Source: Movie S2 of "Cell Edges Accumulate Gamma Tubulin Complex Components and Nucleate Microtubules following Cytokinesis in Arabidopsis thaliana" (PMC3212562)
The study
The authors use live spinning disk confocal imaging of Arabidopsis thaliana seedlings to ask where microtubules are initiated in young root and leaf epidermal cells, and which way they grow.

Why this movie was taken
It follows growing microtubule ends inside a root epidermal cell of the late division zone, at the focal midplane (corresponds to Figure 3F). Roots were from 5–7 day seedlings. The cell expresses EB1b-GFP (green, 35S promoter), which marks growing microtubule plus ends as moving spots. No drug treatment or mutation is mentioned. Left panel ("frames"): normal time-lapse. Right panel ("running average"): the same cell with 3-frame averaging, to make the direction of spot movement easier to see; it is black in the last frame. The printed clock runs from 00:00 to 04:36 over 24 frames, about 12 s per frame if read as min:s, but the caption says 5 s, so the true interval is unsure. The scale bar is unlabelled; it is 5 µm in the matching figure.

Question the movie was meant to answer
Where in the cell do EB1b-GFP spots appear, and in which directions do they move?

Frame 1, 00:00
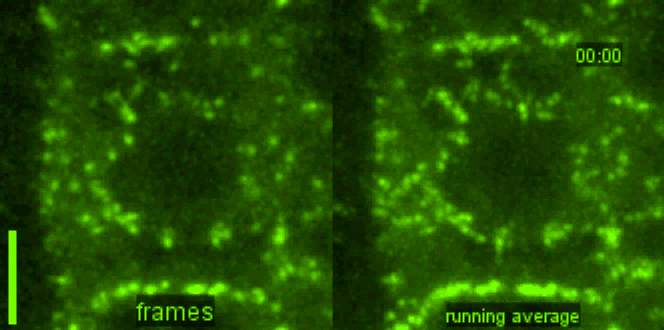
This root epidermal cell is still in the late division zone and must organise its microtubules without a centrosome. In plant cells generally, γ-tubulin complexes start microtubules at the nuclear surface, at the cortex beneath the plasma membrane and on existing microtubules. EB1b binds the freshly added tubulin at a growing plus end and leaves when growth stops, so each EB1b-GFP spot reports active polymerisation, and a spot's first appearance only approximates where its microtubule began. The movie asks where these ends appear and which way they travel.

The cell looks to be in interphase: a large central region almost free of EB1b, most likely the nucleus, is surrounded by growing ends, and no spindle or phragmoplast is evident. At this midplane the cortex is cut edge-on, and EB1b ends crowd along both end walls, in nearly continuous rows, and more loosely along the sides. Other ends lie in the cytoplasm between nucleus and cortex. In the averaged panel, short tracks beside the nucleus suggest microtubules growing along its surface and others spanning toward the side cortex, but one image cannot give their direction. The end-wall rows may include ends from the adjoining cells, since two cortices meet there.

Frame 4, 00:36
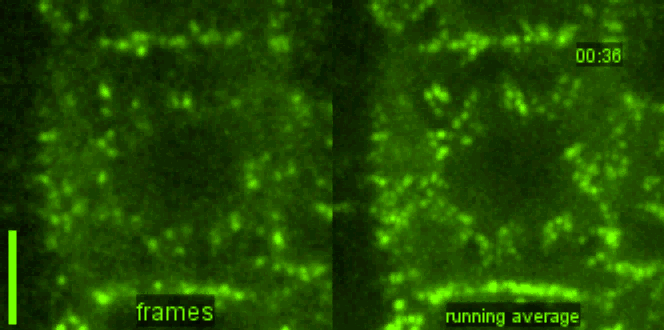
Microtubules around the nucleus grow in several directions: along its surface, away from it and, in places, toward it. At the lower flank, one EB1b-GFP end advances steadily along the nuclear edge, covering about 1.4 µm from 00:00. On the left flank, another gains about 1 µm toward the side cortex in two steps, and beneath the nucleus two or three ends appear to move toward the nearer end wall. These fit microtubules starting at or near the nuclear envelope, where γ-tubulin complexes are known to sit in plant cells, but their first appearance is not captured.

Above the nucleus the traffic is different. An end on the upper left side, and probably a second nearer the middle, approach the nucleus at about 0.5–0.6 µm per frame. Microtubules that began elsewhere, perhaps at the cortex, therefore also reach the nuclear region.

The surface-following end would be growing at about 2.3 µm/min by the printed clock, or about 5.5 µm/min with 5 s frames; both are plausible for plant microtubules.

Both end-wall cortices keep their rows of growing ends as individual spots change, so growth there is continually renewed; its direction cannot be resolved in this crowd.

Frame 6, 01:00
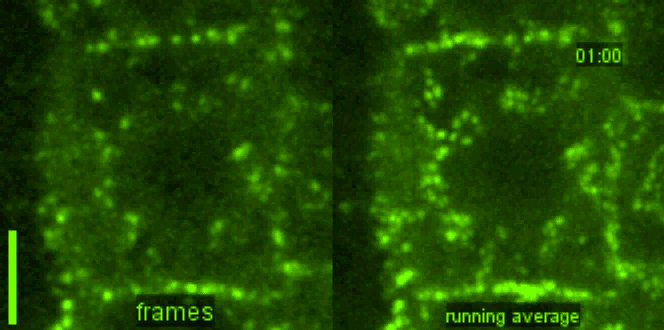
Microtubules keep growing around and away from the nucleus, and the perinuclear ends are being replenished. On the lower right flank, an EB1b-GFP end advances about 1 µm along the nuclear margin, close to the earlier rate. The end that approached from above reaches the upper left margin and continues down it, gaining about 1.2 µm in two steps, so some surface-following microtubules arrive from the cytoplasm rather than start on the envelope. On the right flank, another end gains about 0.5 µm toward the side cortex by 00:48, then becomes hard to follow.

On the lower left flank, one or two ends occupy nearly the same patch in each frame. This could be repeated initiation there, several microtubules following one path, or growth through the focal plane. Between nucleus and end wall, a faint pair of ends shifts slightly wallward, although matching them is uncertain.

A bright end also appears on the upper right nuclear flank by 01:00. It may have started there or grown into focus.

In the side cortex, a persistent spot near the lower corner barely moves. Cortical microtubules crossing this plane would probably look like that, so the midplane under-reports their growth. Both end-wall rows remain populated.

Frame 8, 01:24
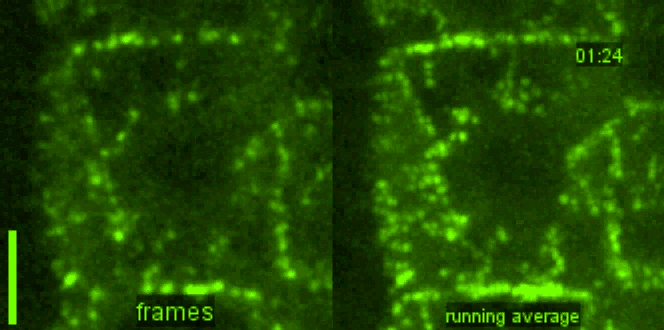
Microtubules now bridge the space between nucleus and cell periphery, and at least one shows clear outward growth. In the cytoplasm near the upper left corner, an EB1b-GFP end advances roughly 1.2 µm toward the upper end wall over two steps, about 3 µm/min by the printed clock or 7 µm/min at 5 s frames. Below the nucleus, ends form a short file that reaches the lower end wall by 01:24, again consistent with outward growth.

The bright end on the upper right flank draws out into a chain toward the side cortex, and its leading end seems to gain about 0.9 µm outward. That bridge therefore probably carries outward-pointing plus ends. On the opposite upper flank, an end shifts about 0.6 µm toward the upper left corner, tentatively along a similar path. Several ends probably share these routes, perhaps on bundled microtubules.

The lower left patch remains occupied, slightly strengthening the case for repeated initiation there, though traffic through that spot would look alike. The end-wall rows stay populated.

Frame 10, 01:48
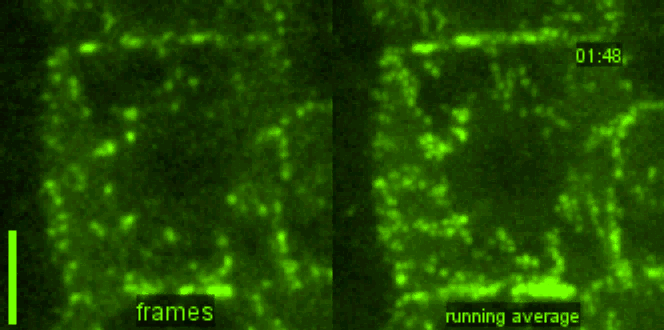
Growth toward both end walls is now better supported. Below the nucleus, EB1b-GFP ends form a short file that descends from the nuclear margin and by 01:48 reaches the lower end-wall row. Its ends each seem to shift about 0.3–0.7 µm wallward per frame, although neighbours are close enough to be confused. Above the nucleus, an end leaves the margin and gains about 0.9 µm toward the upper wall in two steps. Microtubules may therefore reach both walls from around the nucleus, contributing some of the ends there, but their fate at the cortex is unresolved.

On the left, one end shifts about 0.65 µm from the upper flank toward the upper corner and another begins to leave the lower patch toward the side cortex, while EB1b still occupies the margin behind them. Such replenishment fits repeated perinuclear initiation, perhaps by γ-tubulin complexes; growth into the focal plane could supply new ends too.

On the right, an end below the nuclear equator moves about 1.2 µm in two steps, down and outward toward the side cortex, so at least some tracks there also point outward.

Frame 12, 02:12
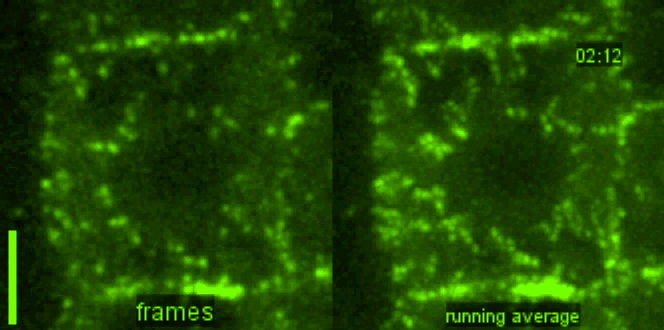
Microtubules now grow outward from the nuclear region on every side. On the lower left flank, one EB1b-GFP end moves about 1 µm along and away from the nuclear margin in two steps (roughly 2.5 µm/min by the printed clock, 6 µm/min at 5 s frames). Other ends occupy the patch it left, which supports repeated initiation there, though microtubules growing through along the same path would look alike. Beneath the nucleus, another end advances wallward by slightly less, behind ends already closer to the wall, probably on a shared route. Farther along, a file near the wall shortens into the end-wall row, as expected if its ends reached the cortex, though they may have stopped growing or left focus.

Above the nucleus, the end that left the margin gains another 1 µm toward the upper wall, with a second about 0.8 µm beside it. On the upper left, an end advances about 1.2 µm toward the corner. On the right, the lower end continues about 1.2 µm toward the side cortex, and a fainter one starts outward along the upper flank. The upper end-wall row brightens as these ends approach, perhaps partly supplied by them.

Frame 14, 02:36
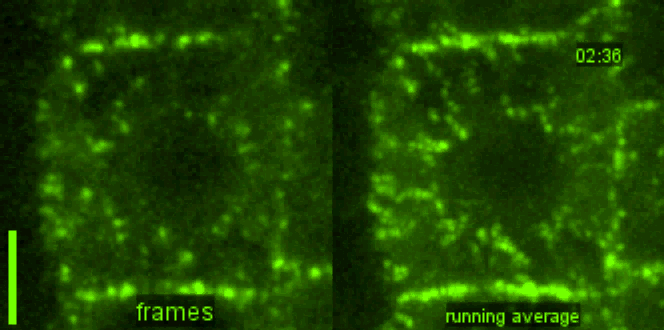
Microtubules on the left and right flanks of the nucleus now show clear growth toward the side cortices. On the left, two adjoining EB1b-GFP ends near the nuclear margin separate: one moves outward by about 1 µm over two steps (roughly 2.5 µm/min by the printed clock, 6 µm/min at 5 s frames), while the other shifts slightly along the margin. On the upper right, an end gains about 0.9 µm outward, continuing its earlier path, so that side too carries outward-pointing plus ends. The perinuclear starting areas fit initiation there, perhaps from γ-tubulin complexes, but the actual origins were not seen.

Above the nucleus, the leading end closes on the upper wall by 02:24 and can no longer be separated from the end-wall row by 02:36, while another end starts from the upper left margin. Beneath the nucleus, an end appears near the margin at 02:24, and the oblique route toward the end wall stays occupied.

In the lower end-wall row, the dense EB1b cluster breaks into separate, dimmer spots, while the whole row stays populated. Local growth there probably fell or spread out, though ends may also have left focus.

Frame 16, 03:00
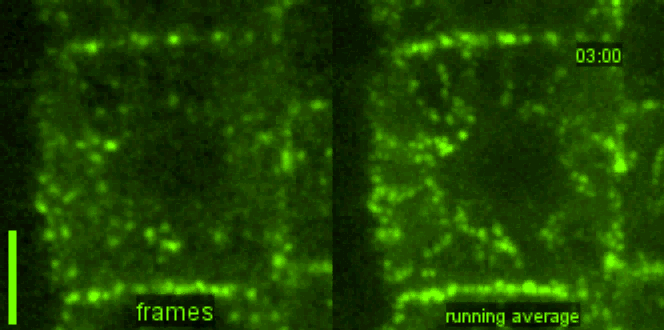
Microtubule growth around the nucleus is being renewed rather than running out. Beneath it, one EB1b-GFP end near the lower margin gives way at 02:48 to a short file along the oblique route to the end wall. The leading end has gained only about 0.3 µm and is no longer distinguishable by 03:00, while the positions behind it stay occupied. This fits successive microtubules following a shared path, perhaps from repeated perinuclear initiation, but ends entering focus could also supply the file.

On the left flank, the bright EB1b spot at the nuclear margin is not new: nearly the same site has been occupied in most earlier frames, while an end lower on that flank gains about 1 µm more toward the side cortex. A recurrent initiation site would look like this, as would microtubules repeatedly crossing the plane there.

On the upper right, an end continues outward by about 1.1 µm, although it is faint at 02:48, and nears a brighter group at the side cortex. On the upper left, another gains about 1.1 µm toward the upper wall.

The upper end-wall row thins into separate spots as the lower row becomes more even, so the two cortices do not change together here.

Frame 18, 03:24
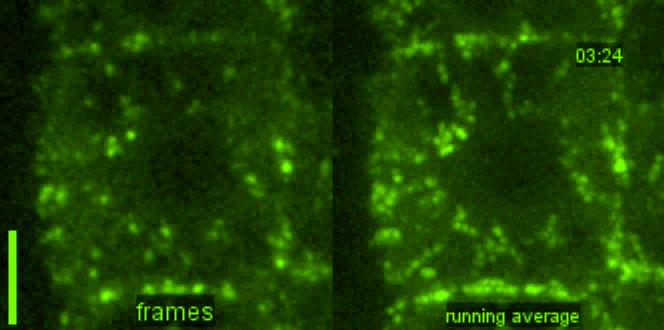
Microtubules from the nuclear region now grow toward a cell corner as well as toward the walls. Off the lower left flank, one EB1b-GFP end advances in two nearly equal steps toward the lower corner, gaining about 1.1 µm (roughly 3 µm/min by the printed clock, 7 µm/min at 5 s frames). On the upper right, the outward-growing end reaches the group at the side cortex, and lower on that flank a pair of ends each shifts about 0.5 µm outward. Above the nucleus, one faint central end and another on the upper left each gain about 0.85 µm toward the upper wall.

On the lower left nuclear margin, an end appears at 03:12 and seems to move about 0.7 µm down the surface by 03:24, behind an earlier end. This again fits repeated perinuclear initiation, with entry into focus still possible. The bright left-flank group stays occupied while one end seems to shift up along the nucleus, so growth there is not only outward. Beneath the nucleus, the compact file disperses into dimmer ends.

Both end-wall rows dim, the upper more strongly. A shared fall points to reduced growth at both cortices or a slight focus change, rather than an event confined to one wall.

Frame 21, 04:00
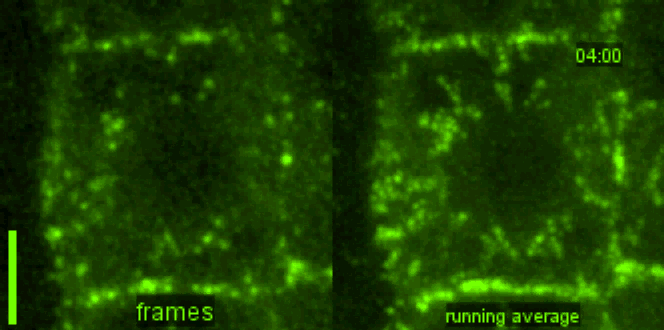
Microtubules beneath the nucleus now appear to diverge from a common site. EB1b-GFP holds a nearly fixed position at the lower nuclear margin while ends repeatedly occupy two arms below it; by 04:00 these form a narrow inverted V. The same position has been occupied in most earlier frames too. This is stronger support for perinuclear initiation, probably by γ-tubulin complexes, than outward growth alone, although crossing microtubules or traffic along a fixed route could make the same shape. Farther along that margin, EB1b dims at 03:48, then several ends reappear by 04:00, so growth there is renewed in bursts or ends move in and out of focus.

On the lower right flank, the leading end of the outward-moving pair gains about 0.7 µm by 03:36 and a similar distance by 03:48, approaching the side cortex, while another follows the nuclear edge behind it. Outward polarity on that side is therefore fairly clear. Above the nucleus, an end closes on the upper wall by about 1.2 µm between 03:36 and 04:00, though one step is ambiguous. The upper end-wall row also fills in again, so its earlier thinning was temporary.

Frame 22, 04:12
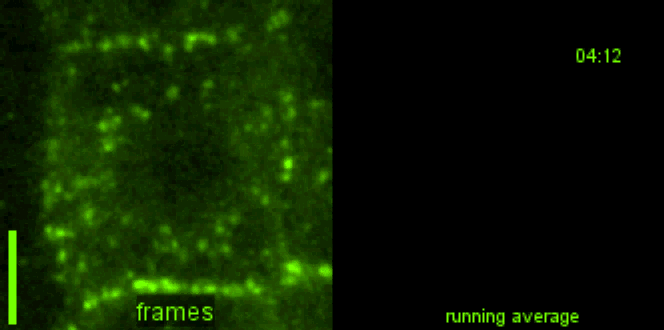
Microtubules below the nucleus keep growing toward the lower end wall from two neighbouring perinuclear sites. The inverted V persists, with EB1b-GFP still at its apex and ends in both arms, so this is more than a one-frame coincidence, although crossing microtubules remain possible. Beside it, three ends farther along the margin each appear to shift wallward by about 0.3–0.5 µm (roughly 1.5–2.5 µm/min by the printed clock, 3.5–6 µm/min at 5 s frames), while another end appears behind them. That again fits initiation at the nuclear surface, probably from γ-tubulin complexes, with entry into focus as the alternative.

Above the nucleus, two ends seem to move about 0.3 µm toward the upper wall, a third ahead of them meets the wall, and a new end marks the upper left margin. On the lower right flank, two ends again occupy the route that earlier carried ends outward to the side cortex, so these are probably growing outward too, though one frame does not show it. The averaged panel is now blank, so these matches rest on single frames. Both end-wall rows remain populated.

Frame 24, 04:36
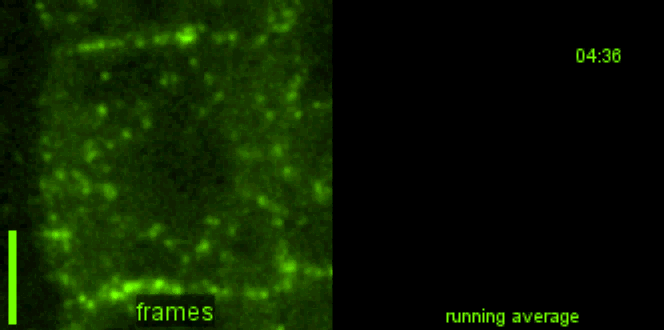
Microtubules from the nuclear region are growing toward both end walls and the right side cortex as the movie closes. Above the nucleus, one EB1b-GFP end advances about 0.9 µm in two steps, obliquely toward the upper wall (roughly 2.3 µm/min by the printed clock, 5.5 µm/min at 5 s frames). A second end, nearer the middle, gains about 0.7 µm, and another appears behind the group. On the lower right flank, the two ends on the shared route move outward together by about 0.6–0.7 µm.

Below the nucleus, the inverted V gives way to one oblique file of three ends. The end at its apex moves about 0.7 µm wallward, one arm's end moves ahead of it, and a new end appears beside the vacated apex. Successive departures from one place fit either a common initiation site or a shared path.

Across the movie, outward growth from around the nucleus is well supported, though some ends grew toward it early on. Perinuclear initiation, probably by γ-tubulin complexes, is likely: EB1b returns to three places on the left and lower margin in at least three-quarters of frames. Crossing microtubules and ends entering focus remain alternatives. Both end-wall rows stay populated, with their initiation sites and polarity unresolved.

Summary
This root cell, apparently in interphase, has no centrosome and grows microtubules around its nucleus and at its cortex. EB1b-GFP marks growing plus ends, so its spots report where polymerisation is active. Throughout the movie, growing ends surround an EB1b-poor nuclear region and fill both end-wall cortices in dense rows, with looser groups along the sides. Up to 01:00, some ends follow the nuclear edge, some leave it, and one or two above the nucleus grow toward it. Outward growth then dominates: toward the upper end wall (01:24–02:24, again from 02:24 to the end), the lower end wall (01:24–02:12), the left side cortex (02:12–03:00), the right side cortex (01:24–03:24, 03:12–04:36) and a lower corner (03:24). Single ends can be followed for 2–4 µm. Ends reappear behind those that leave, especially at three places on the left and lower nuclear margin, as expected if γ-tubulin complexes there keep starting microtubules. Both end-wall rows dim around 03:24, the upper more strongly, and refill by about 04:12.

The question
EB1b-GFP spots appear repeatedly around the nucleus and move mainly outward on all sides. Among short stretches of four consecutive frames outside the walls, 50 pointed away from the nucleus and 16 toward it; chance matching gives about 16 each way, so most real movement is outward. Typical growth is 0.44 µm per frame, about 2.2 µm/min by the printed clock or 5.3 µm/min at 5 s frames. Growth is not purely radial, since some ends follow the nuclear edge and a few approach it. Where spots are initiated is less certain: recurrence at fixed places on the nuclear margin favours perinuclear initiation, which is known in cycling plant cells (PMC3842039), but crossing microtubules or ends entering focus could look alike. At the end walls, crowding hides both initiation and direction.

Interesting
Three places on the nuclear margin hold EB1b in at least three-quarters of frames, more than if spots were scattered evenly around the nucleus. They may be recurrent initiation sites, or EB1b may linger at them, or microtubules may keep crossing there. That the sites recur is fairly certain; their cause is not. Imaging EB1b with a γ-tubulin complex marker would separate these.

Growing ends often follow one another along the same route, as beneath the nucleus and on the lower right. Several may start at one site, or grow along existing microtubules; in plant cortical arrays, most new microtubules start on older ones (PMC8211667). Labelled tubulin would show which applies here.

The two end-wall rows rise and fall partly together, and the upper row brightens near 02:12–02:48 as ends from the nucleus approach it. Arriving ends may help supply the walls, but a focus change could affect both rows, and neighbouring cells share these walls. Confidence is low. Z-stacks in cells expressing EB1b mosaically would test it.

